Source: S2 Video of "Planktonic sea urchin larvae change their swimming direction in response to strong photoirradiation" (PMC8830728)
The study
The authors ask whether planktonic sea urchin larvae, which swim with cilia and not muscle, respond to light, and which photoreceptors and neurons would be involved. They use two species, Hemicentrotus pulcherrimus and Temnopleurus reevesii.

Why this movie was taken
It is part of the first, descriptive behaviour test. A larva of T. reevesii, with no drug, morpholino or dissection mentioned, is in a dish of seawater where it had been staying at the water surface in the dark; strong light is then applied during the recording. S1 Video is the counterpart in H. pulcherrimus. Single panel, 640 by 480 pixels, with no fluorescent marker described; colours and brightness reflect illumination, not a reporter. No clock or scale bar is visible in the two frames supplied, and the frame interval, the moment the light comes on and which side of the image is the water surface are not stated for this movie.

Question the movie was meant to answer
Does a T. reevesii larva at the water surface respond to strong light, and if so, how do its position and swimming change?

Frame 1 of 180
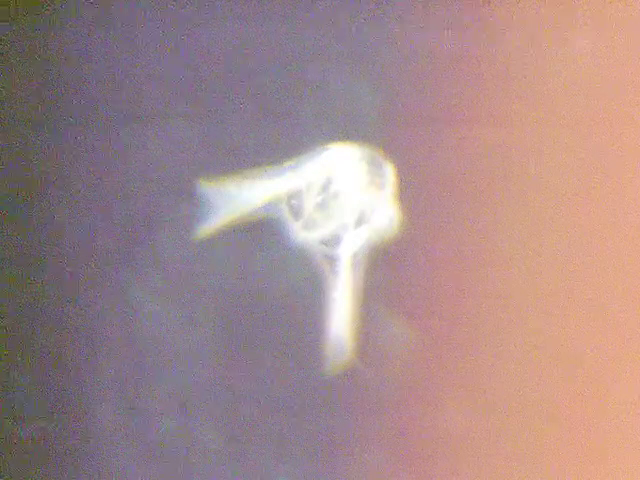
The larva is a planktonic pluteus, a ciliated body carried on a calcite skeleton, with no swimming muscles. Here it scatters light brightly against the seawater, and two arm-bearing projections diverge at nearly a right angle from a compact body. The projection with two tips joined by a paler sheet is probably the anterolateral arms and oral hood; the narrower one may be the postoral arms overlapping in side view. Bright struts around darker gaps in the body could be skeleton, gut wall or both.

In sea urchin plutei generally, a ciliary band runs along the arms and around the mouth. Its beating drives feeding currents and carries the larva forward, arms leading, while its dense skeleton pulls it down. Neurons and transmitters such as serotonin, dopamine and acetylcholine can alter the beat, so holding a position at the surface reflects a balance between propulsion, orientation and sinking. The experiment asks whether strong light, presumably detected by opsin-bearing cells, shifts that balance.

At this starting point the larva is intact with its arms spread, and nothing suggests damage. Individual cilia are not resolved and one frame cannot show motion, so whether it is hovering or swimming, or already receiving the stimulus, remains open.

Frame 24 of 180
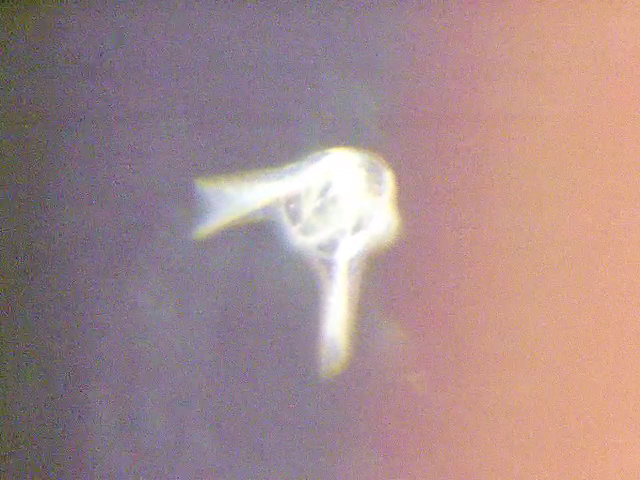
The larva is essentially holding station: it keeps its place, its arms stay spread at the same angle, and the body only settles very slightly. Over these frames it pivots by a degree or so, the body dropping a little while the paired arm tips stay almost fixed and the narrower arms swing slightly toward them. Because all parts turn together, this looks like rigid rotation on the calcite skeleton. Slight imbalance between ciliary thrust and weight, or gentle water movement, could cause it.

A small particle drifts steadily away from the tip of the narrower arms while the larva barely moves. That fits water being driven past it by the ciliary band, so hovering probably involves active beating, although one particle cannot exclude background flow.

No step in illumination is evident, though camera exposure could mask one. This interval therefore probably serves as a baseline, with no light response yet shown.

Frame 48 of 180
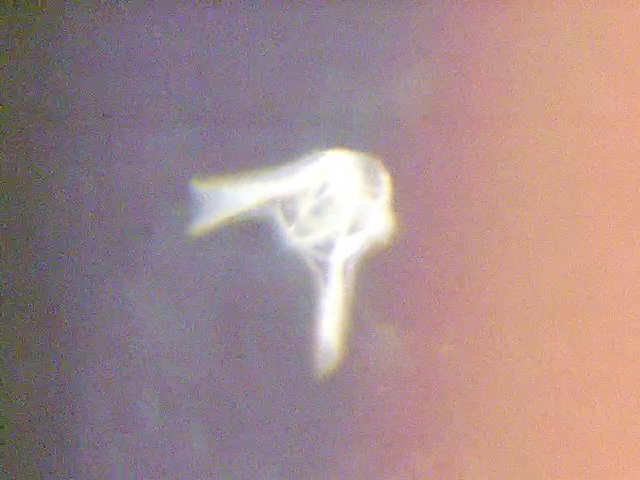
The larva holds station for most of this interval, then slips slightly in the direction its paired arms point. Body and both arm groups shift together by only a few percent of body width, almost entirely in the last few frames. The nearby particle does not shift with them, which argues against simple camera movement. This could be the start of arms-leading propulsion, but a step this small could also come from local flow.

Before the slip, the paired tips spread apart by roughly a fifth and then close again. A small roll of the rigid skeleton about the arm axis would produce this in projection, although slight flexing of the arms or hood remains possible.

The particle keeps moving away from the narrower arms, still consistent with active ciliary pumping during hovering. No clear step in illumination appears and there is no ciliary reversal or backward swimming, so I would not yet call this a light response.

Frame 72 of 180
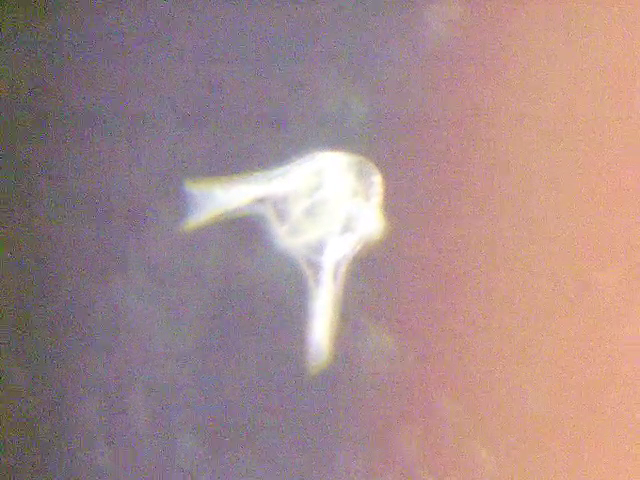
The larva keeps hovering while creeping slowly in the direction of its paired arms, by about 6% of body width, in small steps through the interval rather than a burst. This continues the earlier slip. The narrower arms also swing a degree or two toward the paired arms along with the body, and the arms stay spread, so it still looks like a nearly rigid skeleton turning slightly under uneven thrust or flow.

Water behind the larva moves much faster than the larva does: a soft-edged particle travels away from the rounded rear of the body, roughly opposite the two arm groups, and slows as it gets farther away. That is where a ciliary band beating in its normal direction should send its wake, so the larva is probably pumping actively, with its thrust largely offset by weight or contact at the surface. A hazy spot beside the narrower arms stays close to them as the larva creeps, so it is probably attached or an optical halo and says nothing about the flow.

There is no backward swimming or clear change in light, so no photoresponse is shown.

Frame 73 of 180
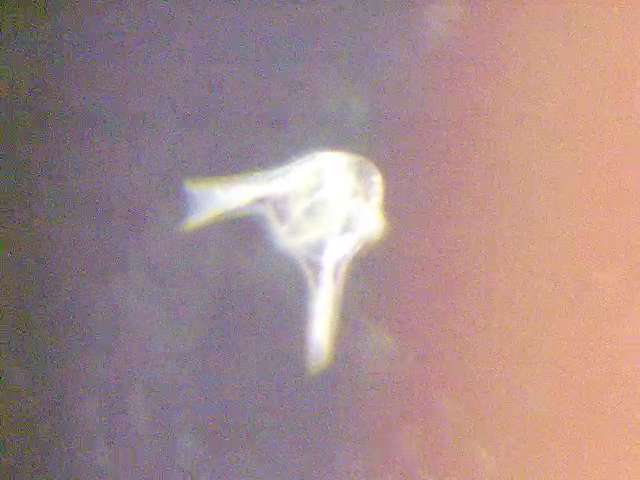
The larva shows nothing new over this single step, because in the dim light the picture is renewed only about every fourth frame and this one repeats the exposure before it. Its unchanged position, arm angle and skeletal gaps therefore cannot show whether the cilia kept beating, paused or changed direction, and cannot be used to exclude a brief startle.

What stands is the baseline up to here: a larva nearly stationary with its arms spread, creeping by only about a third of one percent of its body width per frame, with no step in illumination. A near balance of ciliary thrust with weight or surface contact still fits that, and this step neither supports nor weakens it.

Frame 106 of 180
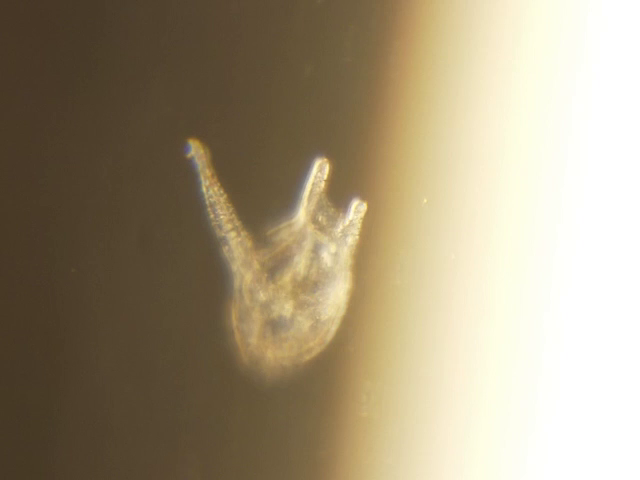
The strong light comes on in this interval, and the larva loses its hovering posture after it. The field brightens at frame 74 while the larva still holds its place with its arms at about 90°. The camera is then overwhelmed from frame 78 to 105, so the beginning of the response is hidden. When the view returns at frame 106, the larva has turned by more than 90°: its arms lie on one side and its rounded rear on the other. Its body centre lies about 0.8 of a body width away, broadly toward where its rear now points.

Light therefore precedes the turn. That order fits photoreceptors acting through neurons on the ciliary band, with unequal thrust around the body turning it, although neither is visible and heat or chance is not excluded. The angle between the arm groups has fallen from about 90° to 45°, so the rigid larva probably also rolled or tilted. The illuminated edge is in a similar place and the whole view saturates, which favours camera overload over a cut, but continuity of the same animal is inferred.

Arms and body look intact, and epidermal texture now shows along the long arm. The shorter pair, joined by a sheet of tissue, probably carries the oral hood.

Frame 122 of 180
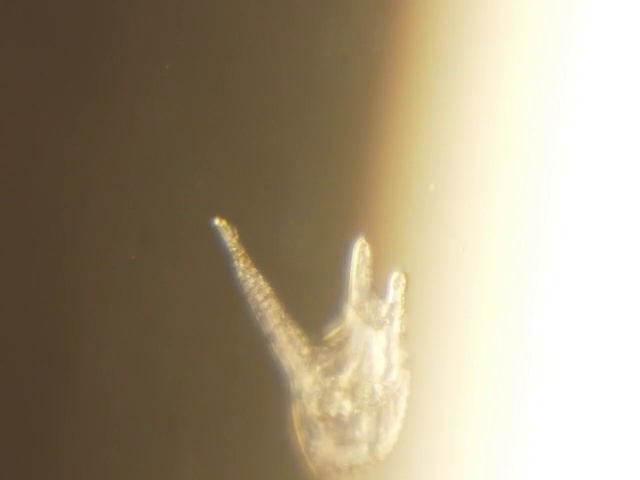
The larva is now travelling backward: its rounded rear leads and its arms trail, at a nearly steady pace that covers about three-quarters of a body width. This contrasts with the earlier hovering and slow creep, which was more than ten times slower. The long arm turns by about 7° and the shorter arms by about 15°, so the angle between them narrows from about 45° to 35°. The arms stay straight, and their tips move apart, so the rigid larva is probably rolling as it retreats and not bending its arms to push.

Reversed beating in the ciliary band would produce this, probably driven by neurons downstream of photoreceptors, and in nature it could take a larva away from intense light at the surface. A particle beside the shorter arms supports it: it drifts toward the larva until about frame 114, then turns and moves off past the arm tips, against the larva's travel and nearly as fast. A simple current carrying the larva would not do this, and a larva sinking passively should drag nearby water along with it. The cilia are not resolved, however, one particle cannot exclude a local eddy, and the direction of gravity is not known.

Backward travel under strong light supports a photoresponse, although the moment it began was hidden.

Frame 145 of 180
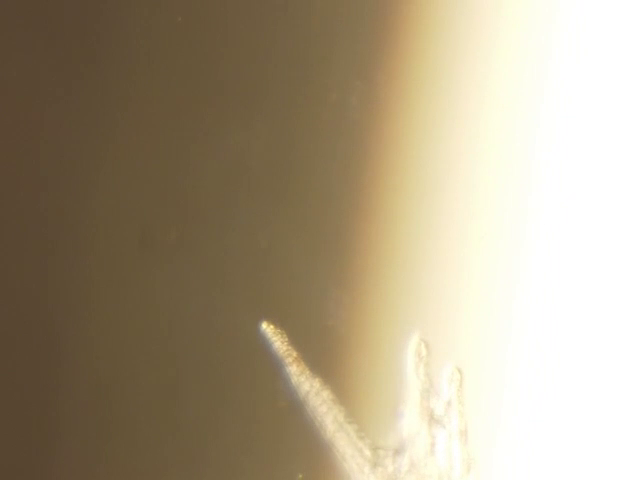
The larva keeps travelling backward without visible slowing, covering about another body width. Its rear has left view, and only the arms and the tissue at their bases remain. Such steady motion suggests a sustained change in propulsion, not a brief startle.

The case for active reversed beating is now stronger. Small particles beyond the arms drift in the direction the arms point, opposite to the larva's travel. Cilia driving water forward past the arms would produce that, whereas a larva merely sinking or carried by a current should tend to take nearby water along. The particles are few, though, so background flow remains possible.

The arms keep their shape while their tips separate by about 5%, which fits a slight roll or turn of the rigid skeleton better than bending.

The larva backs further into the brighter zone, so this is not simple steering toward dimmer water within the image. Light could instead trigger retreat from the surface regardless of local brightness, probably through photoreceptors and neurons acting on the ciliary band, neither of which is visible here.

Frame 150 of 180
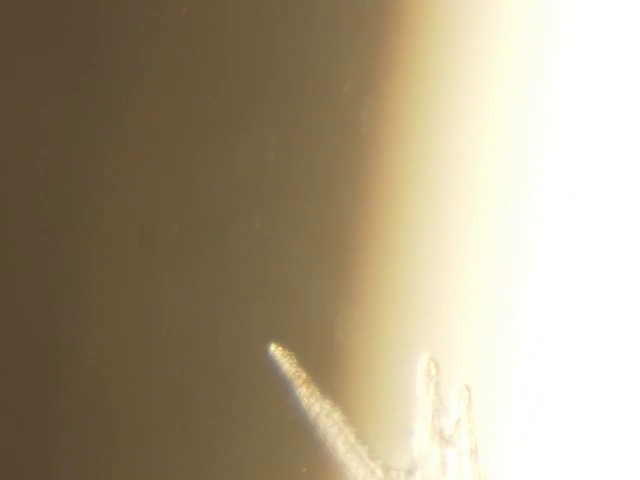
The larva is still backing away with its arms trailing. The arm tips retreat in small, nearly equal steps at about the pace seen before, with no pause or return to arms-leading swimming, so whatever changed its propulsion is being sustained. Sustained reversal of the ciliary band remains a likely cause. The arms keep their spread and turn together by only about a degree, so bending is not driving the motion.

A particle beside the long arm drifts slightly in the direction the arms point, opposite to the larva, so a uniform current is not simply carrying it. However, a particle far from the larva drifts a similar amount the same way, at less than half the larva's pace, which could be background flow. These slow drifts therefore do not by themselves show a ciliary jet, and sinking through gently moving water would also fit them, since the direction of gravity is unknown. Faint material between the arm groups travels at nearly the larva's own pace, so it is probably attached or a reflection and does not report the water.

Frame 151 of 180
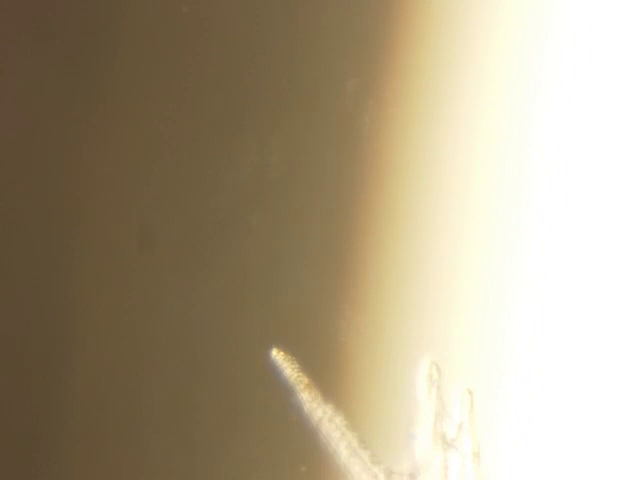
The larva keeps backing away, with its arm tips retreating together by a small amount in this single frame step, in the same direction and at roughly the pace seen before. The change in propulsion therefore still holds, with no pause, jerk or return to arms-leading swimming. The arms keep their shape and spread, so the calcite skeleton is being carried as a nearly rigid unit, not driven by arm bending.

A small particle beside the long arm stays almost in place while the arm slides past it, which again argues that the larva is moving through the water rather than being carried by a uniform current. That does not separate reversed ciliary beating from sinking under weakened forward beating: either would move the larva past nearby water, and neither the cilia nor the direction of gravity can be seen. One step adds continuity to the backward retreat under strong light, but no new evidence for its mechanism.

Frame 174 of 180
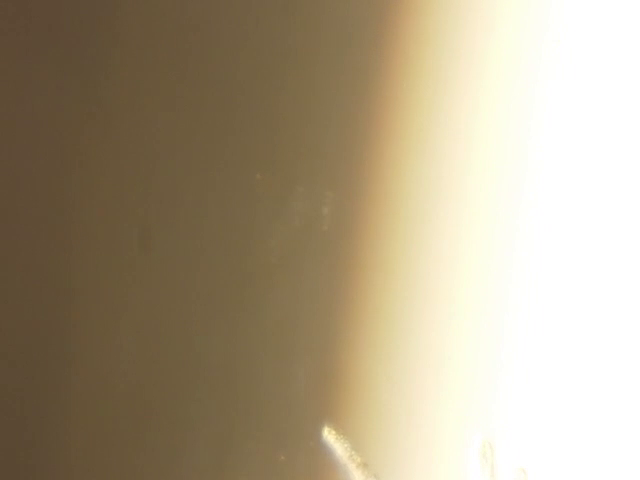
The larva keeps retreating with its arms trailing, and only the distal arms remain in view. Midway the retreat changes course: between about frames 161 and 168 the larva slips sideways, swinging its path by some 40° toward the brighter zone, while its pace falls to about two-thirds. It then returns to its earlier heading and nearly its earlier pace, without a stop or arms-leading swimming. Both arm groups share the swerve and keep their spread, so the rigid larva is responding to a change in thrust or in the surrounding water, not to bending arms. Uneven ciliary drive between the two sides would steer it this way, but a local current, a roll or travel out of the plane could also contribute.

A particle beside the long arm drifts the other way during the swerve and then nearly stops, so neither a camera shift nor a uniform current explains it. Another particle farther beyond the arms also moves opposite to the larva, at a different rate, so the water is not moving as one body. Ciliary jets with return flow could create this pattern, but so could currents at different depths. Sustained backward travel in strong light still fits a photoresponse, with ciliary reversal and sinking not separated here.

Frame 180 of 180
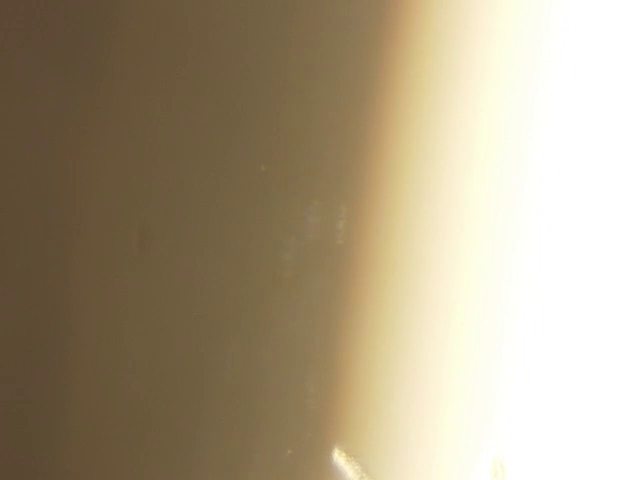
The larva is still retreating with its arms trailing as the recording ends. The tips of the long arm and of the short arm withdraw together at a nearly even pace, keeping their spacing, and the sideways swerve does not recur. This continued travel fits a sustained change in ciliary propulsion, with the arms carried stiffly on their skeleton.

Two small particles, one beside the long arm and one well beyond it, drift partly against the larva, so a uniform current is not carrying it. The faint material beyond the arms keeps almost the larva's pace and direction, so it may be attached to the larva or be a reflection of it, and it is no guide to the water.

Overall, the movie shows hovering in dim conditions, light coming on while the larva still hovers, and persistent backward travel once it can be seen again under strong light, consistent with a photoresponse. Opsin-bearing cells and neurons reversing the ciliary beat is a plausible route, supported by the particle driven forward past the arms early in the retreat. Sinking under weakened beating is not fully excluded, and the photoreceptors and neurons are untested here.

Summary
A pluteus swims and holds position through its ciliary band, while its dense calcite skeleton pulls it down. Neurons can alter the ciliary beat, so light detected by opsin-bearing cells could change swimming without any muscle. The recording has no clock, so times are frame numbers.

From frames 1 to 73, in dim light, the larva hovers with arms spread at about 90°, creeping only slightly in the direction of its paired arms. A particle leaving its rear suggests active pumping.

The field brightens at frame 74 with the larva still in place through frame 77. From 78 to 105 the strong light overwhelms the camera. At frame 106 the larva has turned by more than 90° and its body lies about 0.8 of a body width away, its arm groups now about 45° apart, probably by roll or tilt.

From frames 106 to 180 it travels rear-first, arms trailing and stiff, more than ten times faster than the earlier creep. It swerves and slows to about two-thirds of its pace around frames 161 to 168 without stopping. Only arm tips remain in view at the end. Sustained ciliary reversal would explain this best; sinking under weakened beating is not fully excluded.

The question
The movie largely answers it. The larva is nearly stationary until strong light comes on, and when it is next visible it has turned and is travelling backward. From frames 122 to 180 alone, the long arm's tip retreats by more than two body widths. A response to light is therefore likely: the larva leaves its position with its rear leading and arms trailing.

The light precedes the turn and retreat, but the response latency is hidden in the saturated frames 78–105. Early in the retreat a particle beside the arms turns and moves off past their tips, against the larva's travel, as reversed ciliary beating would drive it. In a companion recording of a larva that stays in place among tracer particles, the water in front flows toward the larva before the light and away from it after; in an Opsin-2 morphant it does not reverse. Other work reports cholinergic agents causing ciliary reversal and arrest in plutei (PMC7017327), and that intense light inhibits cholinergic neurons that drive forward swimming (PMC10465340). In this movie, without a visible surface, known direction of gravity or resolved cilia, I cannot confirm that the larva descends or that its cilia reverse. One larva and no dark control also leave heat and spontaneous behaviour open.

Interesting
1. The larva backs into the brighter zone (frames 122–180). Light may trigger a stereotyped retreat rather than steering toward dimmer water. Confidence is moderate to low, since image brightness may not match light at the larva. Varying the direction and intensity of light separately would test this.

2. Retreat persists through the last frame despite a brief sideways swerve and slowing (frames 161–168). The ciliary band may enter a sustained reversed state with fluctuating or uneven drive between its sides, rather than a brief startle. Confidence in persistence is high, in mechanism moderate to low: roll, depth or flow could alter the apparent path. High-speed imaging of cilia in tethered larvae, with light pulses of different lengths and tracer beads, would separate reversal from sinking.

3. While the larva hovers, a particle moves away from its rear by frame 72. Station-keeping may be costly active pumping, balanced by weight or surface contact. Confidence is low, from one particle. Bead velocimetry with and without surface contact, in dark and light, would test it.

